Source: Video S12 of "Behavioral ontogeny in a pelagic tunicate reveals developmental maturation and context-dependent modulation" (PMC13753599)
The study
The authors film larvae, juveniles and adults of the planktonic tunicate Oikopleura dioica, track body points with DeepLabCut, and use unsupervised methods to compare behaviour across life stages, and in adults inside or outside the house, a secreted filter-feeding structure around the trunk.

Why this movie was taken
It is an example clip of one adult (day 5) out of its house, assigned to state S2, one of 13 posture-based states of a hidden Markov model. Adults were filmed in their houses for 5 min, then forced out and filmed for 5 min more. Wild-derived animal, sex not determined; no fluorescent marker. Single monochrome view under 850 nm infrared light, of a circular agarose arena in sea water, 10 mm across and 3 mm deep. The methods state dark-field lighting, but the animal appears dark on a light background. Recorded at 30 frames/s; playback speed not stated. No clock or scale bar.

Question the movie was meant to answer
What do the body posture, tail movement and path of an out-of-house adult look like during this model state?

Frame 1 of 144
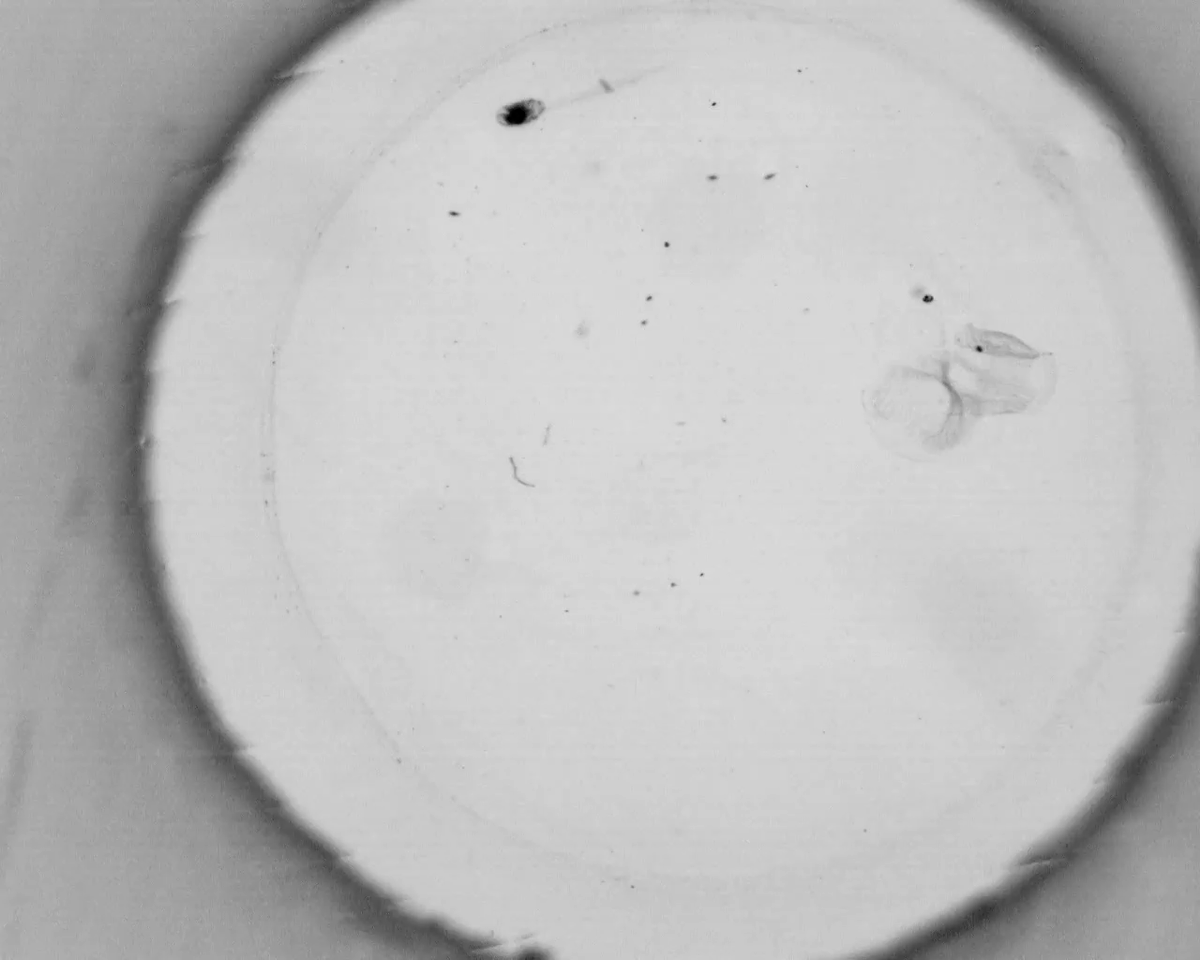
This adult *Oikopleura dioica* is out of its house and holds its tail extended, in a posture compatible with either swimming or a pause; one frame cannot separate them. The compact trunk, near the arena edge, carries the mouth, pharynx, gut and gonad, and its darkest part is probably the food-filled gut and other dense tissue absorbing infrared light. The tail leaves from the paler side of the trunk and runs along the arena edge as a faint line, nearly straight in this view. It is a thin transparent blade: a notochord flanked by two bands of muscle cells, driven by motor neurons of the caudal nerve cord. It is so faint that its broad face is probably turned to the camera, in which case any arch toward or away from the camera would not show. In other work, alternating contraction of these bands sends waves along the tail (PMC10688231), bending it against the stiff notochord. Inside a house that beating pumps water through the food filters; outside, the same motor drives swimming.

The translucent, chambered structure across the arena is probably the discarded house, a cellulose and glycoprotein secretion of the trunk epithelium, with folds suggesting its filters and walls. The small dark specks are probably particles or faecal pellets.

The clip asks what tail motion and path go with model state S2 once the load and confinement of the house are gone. The animal was forced out, so disturbance may also shape its behaviour.

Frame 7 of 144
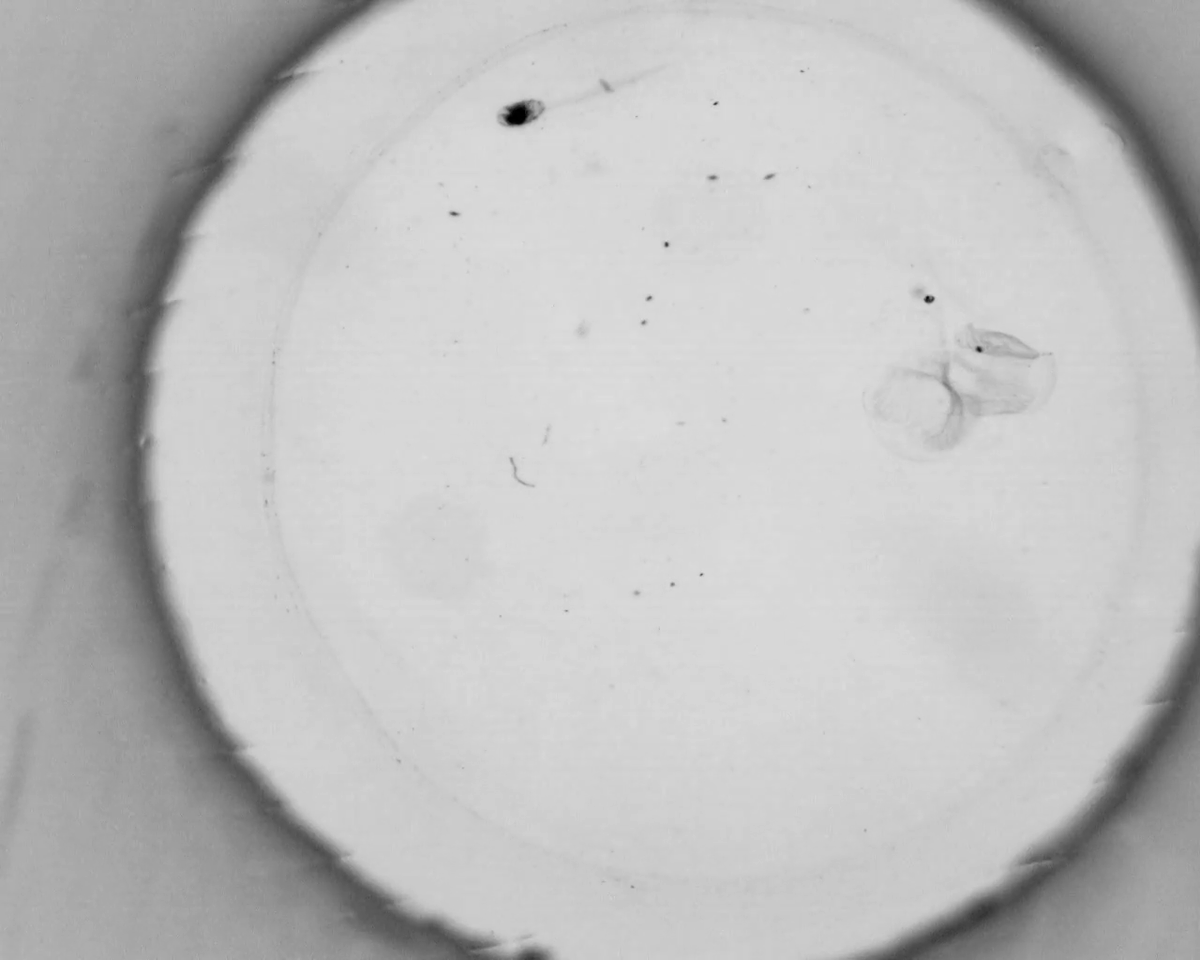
The adult is pausing rather than swimming: over these seven frames its trunk keeps its place and heading near the arena edge, and its tail stays extended, with no visible bend travelling along it. This favours the pause among the two readings left open by the first frame. At real-time playback, the interval is only about 0.2 s, so it could still be a short gap between bouts.

The unchanging tail probably means the caudal motor neurons are not driving alternating contraction, so the muscle bands are relaxed or evenly balanced and the elastic notochord holds the tail out. Its straightness is less certain: the faint blade is probably seen on its broad face, and because the tail bends across that face, a steady arch in depth would look straight from here. The short dark bar across it is probably a small particle lying against the blade.

A few small particles nearby shift only slightly, as expected from weak residual drift, with no sign of a tail-driven current. Whether the pharyngeal cilia or the heart are active cannot be resolved here. So far, state S2 looks like a quiet posture with the tail held out.

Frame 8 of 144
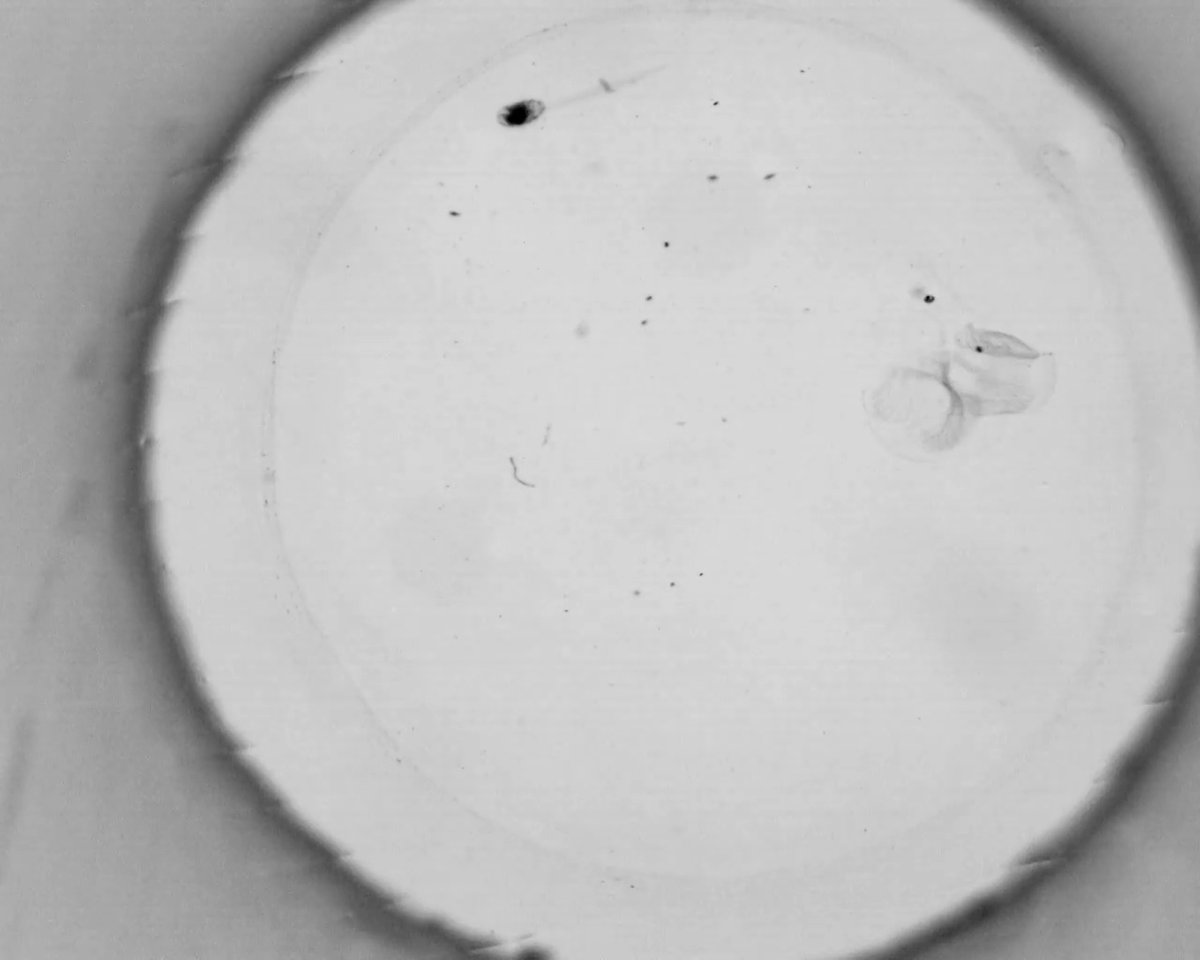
The adult stays in its pause. From one frame to the next, its trunk keeps the same place and heading, and its tail keeps the same line with no bend starting at the base or travelling toward the tip. One frame is about 0.03 s at real-time playback, too short to show how long the pause lasts. It does make hidden beating a little less likely, because a fast beat would have to return to the same shape every time a frame was taken.

The surrounding water agrees: the particles and the probable discarded house hold their positions, so there is no sign of a tail-driven current. The caudal motor circuit is therefore probably still silent or giving only balanced muscle tone, with the notochord keeping the tail extended at little cost.

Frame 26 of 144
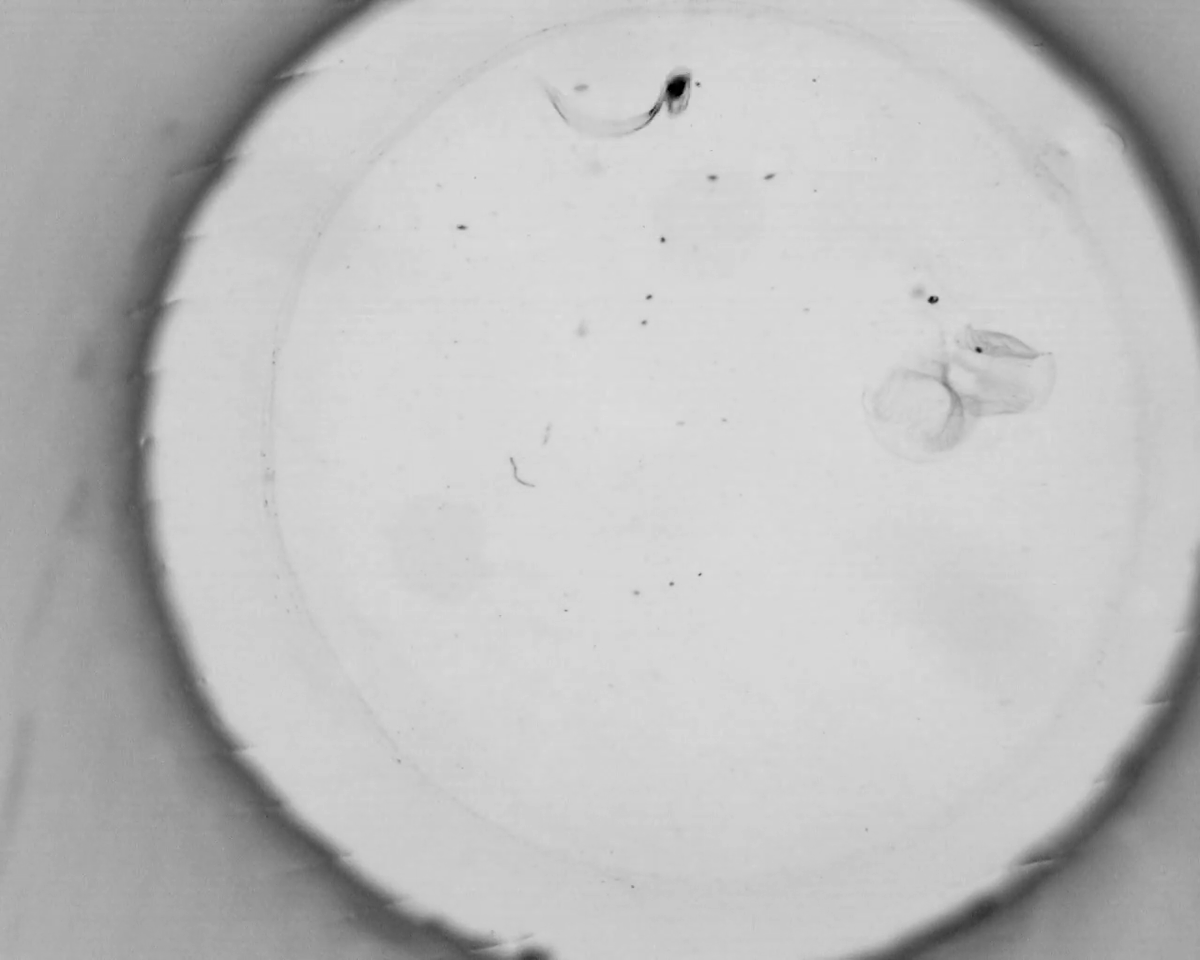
The adult ends its pause with a swimming bout whose first beats run toward and away from the camera, then become a fast dash. Trunk and tail hold still through frame 17. One frame later the tail is drawn in and foreshortened, and the trunk has jumped about 0.4 mm toward it, then moves back by frame 21. By frames 23 and 24 the tail lies on the opposite side of the trunk. Short dark bars cross the tail in frames 18, 19 and 22 to 24, probably the flat blade seen end-on where it bends in depth, and the trunk looks rounder in frames 19, 20 and 22, probably because it tips. By frame 26 the tail forms a deep curve in the image plane, so the body has probably also rolled. The trunk has passed the resting place of its tail with roughly reversed heading. In the last three frames it covers nearly 2 mm, or almost 20 mm/s if playback is real time.

Caudal motor neurons have probably recruited the muscle bands strongly, first turning the body and then supplying thrust; full beat cycles are not resolved here. Nearby particles are displaced, as expected from a tail-driven current, while the probable house barely moves. No trigger is visible, so the start may be spontaneous. My earlier picture of S2 as quiet was premature: this clip includes vigorous turning.

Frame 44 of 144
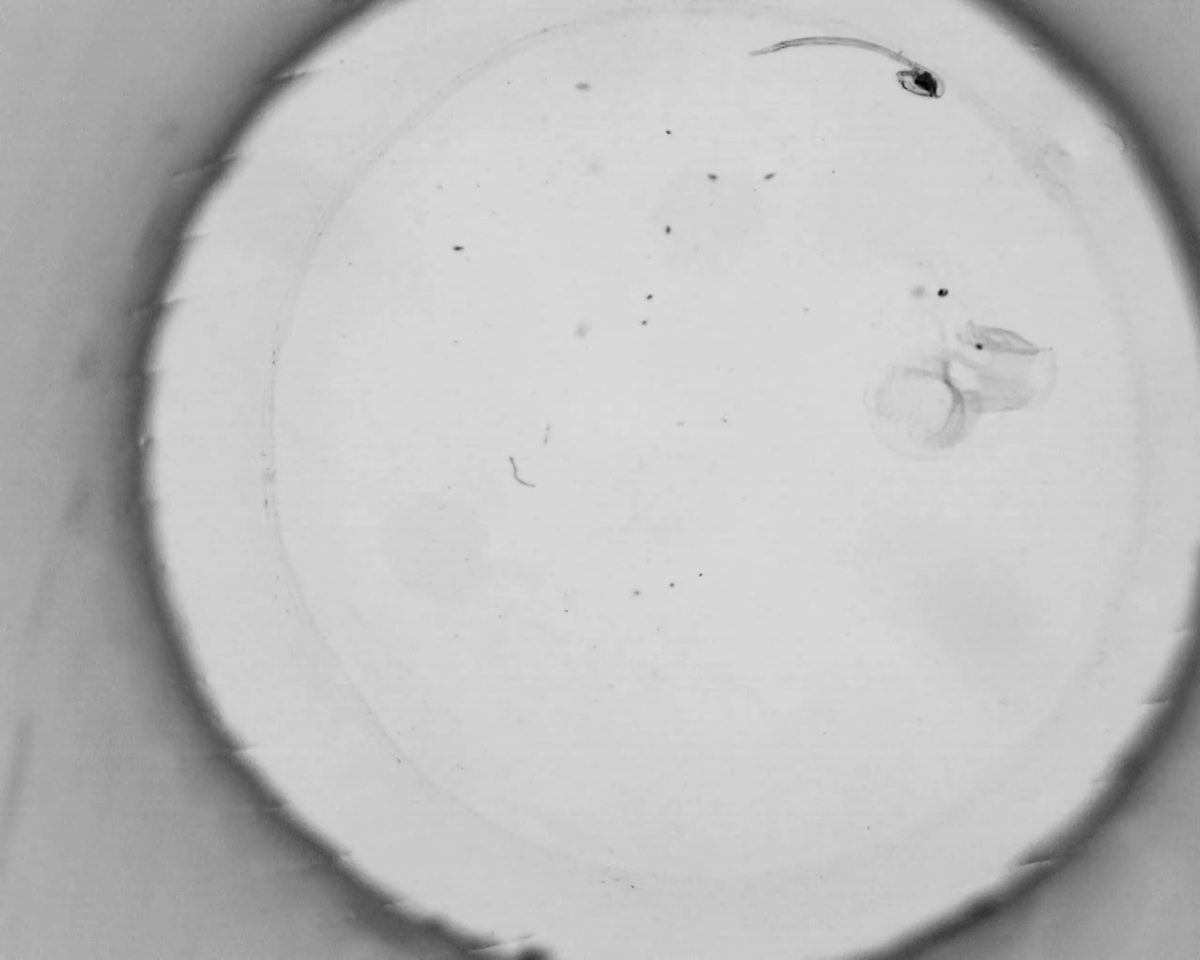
The adult finishes its dash, brakes while still beating, coils its tail once and falls still, all within about 0.6 s if playback is real time. During the dash the curve of frame 26 becomes a clear S by frame 27 and the opposite curve by frame 28, as expected if the two muscle bands are recruited alternately and the bend travels toward the tip. The trunk covers about 2 mm along the arena edge by frame 29, at up to 0.9 mm per frame, and slows sharply by frame 30. To frame 37 the tail keeps arching and flattening while the trunk rocks by at most about 0.4 mm per frame with little net travel, so these beats give almost no thrust.

At frame 38 the tail wraps into a nearly closed loop around the trunk, and the trunk jumps about 0.7 mm toward where the tail had lain. One frame later the loop has opened and the trunk has moved most of the way back; by frame 41 the tail is a shallow arch. Such a deep one-sided bend probably reflects strong drive to one muscle band, with the notochord's elastic recoil helping it reopen. Place and heading end nearly unchanged, so it may be an aborted turn or a postural flexion.

Particles near the dash's starting area keep drifting, probably in its fading wake. So far, the clip pairs brief bursts and extreme tail bending with pauses.

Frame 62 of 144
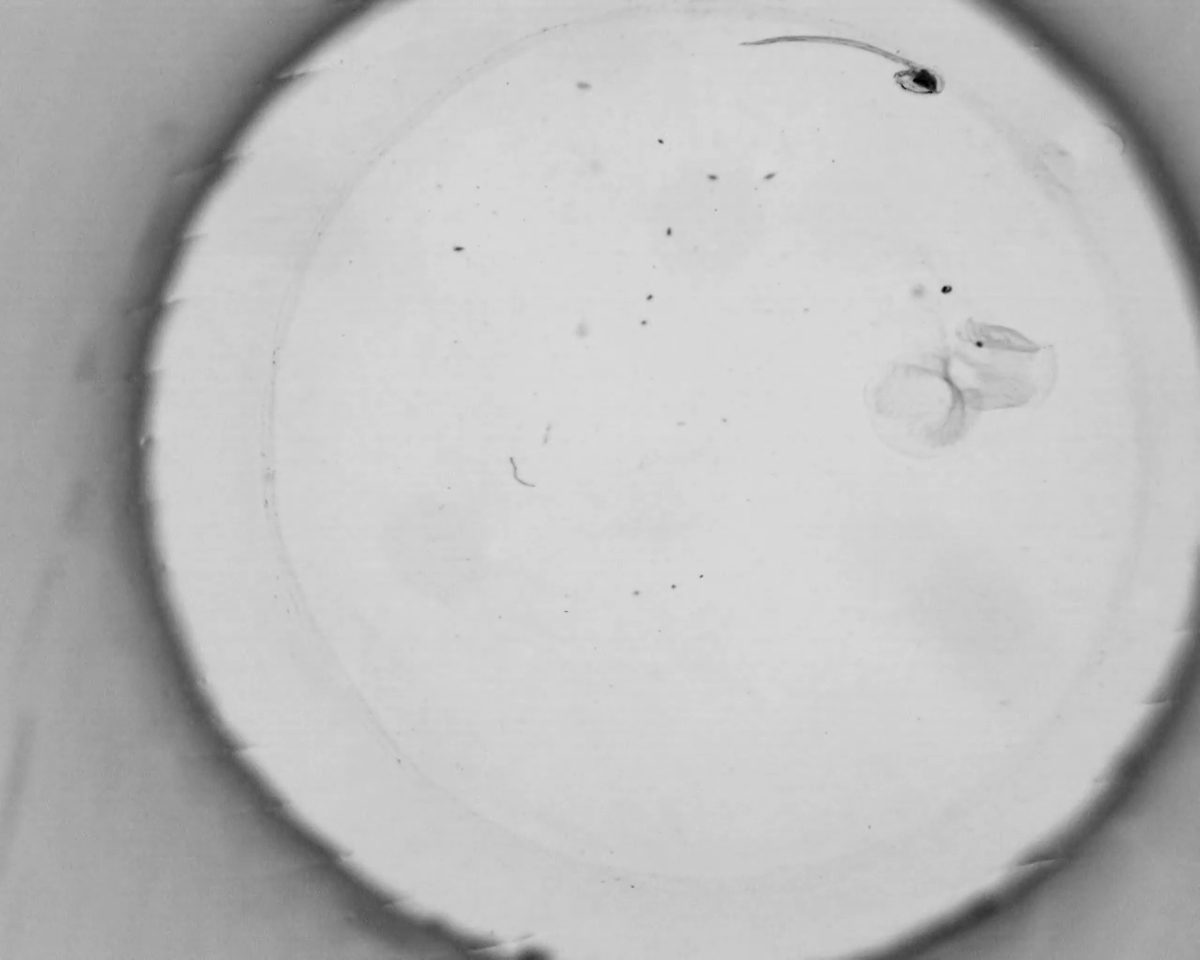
The adult stays in its second pause, about 0.6 s long so far if playback is real time, and no new beat starts. The trunk holds its place, turning by less than 10°, while the arched tail opens slowly, its tip creeping outward by roughly 0.1 mm. Most of that creep comes in the first half of the interval and it is fading by the end. This slow, one-way, slowing motion does not look like a swimming stroke. It probably reflects fading tone in one muscle band as the elastic notochord recoils against water drag, though slight passive drift of the body could contribute.

The tail lies on the same side as the paler end of the trunk, probably the pharynx and mouth. In *Oikopleura* the tail shifts ventrally before the first house is expanded (PMC7921577), so it can lie forward under the pharynx instead of trailing straight behind.

Only a few particles still creep, including one above the probable house, as expected from a decaying wake. The tail now looks darker and narrower than in the first pause, so it is probably seen nearer its edge, which shows its arch. The two pauses therefore show different views of the tail and cannot be compared directly for shape.

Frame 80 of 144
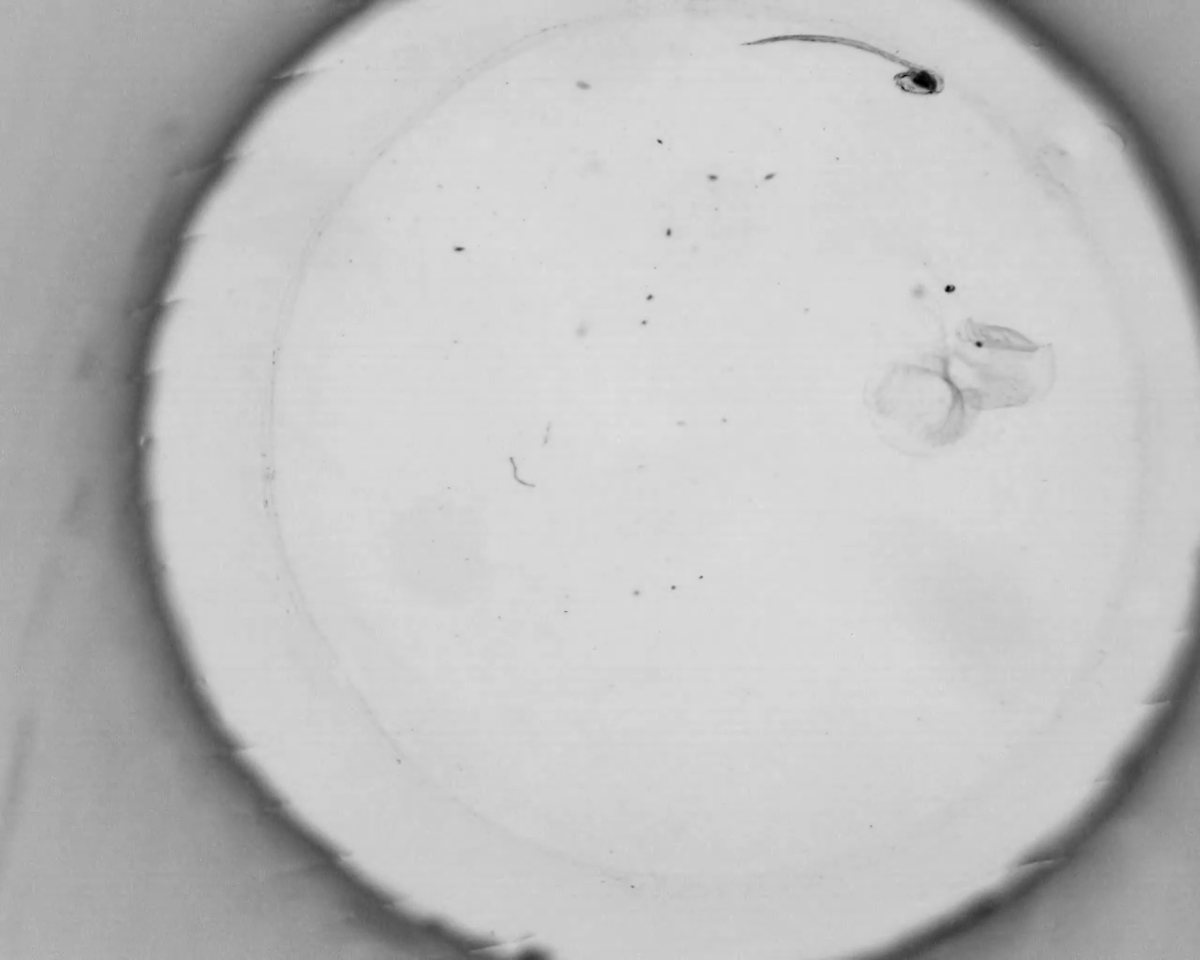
The adult stays in its second pause, now about 1.2 s long if playback is real time, and the slow opening of its tail has stopped. Trunk, tail arch and tail tip keep nearly the same positions from frame 62 to frame 80, with no bend starting at the tail base.

That plateau limits my last note. If fading muscle tone and notochord recoil were returning the tail to a straight resting shape, it should keep opening, yet it settles while still arched. The relaxed tail and notochord may simply rest in a gentle curve, which fits an opening that slowed smoothly to a stop. One muscle band may instead be holding weak, steady tone, which would cost little and make no thrust. Contact with the arena floor or passive drift in the dying wake could also explain it. The first pause does not decide this, because the tail's bending was then probably turned out of view.

Only a few particles still creep, including the one beside the probable house, by roughly 0.03 mm, so the animal is not driving a detectable current.

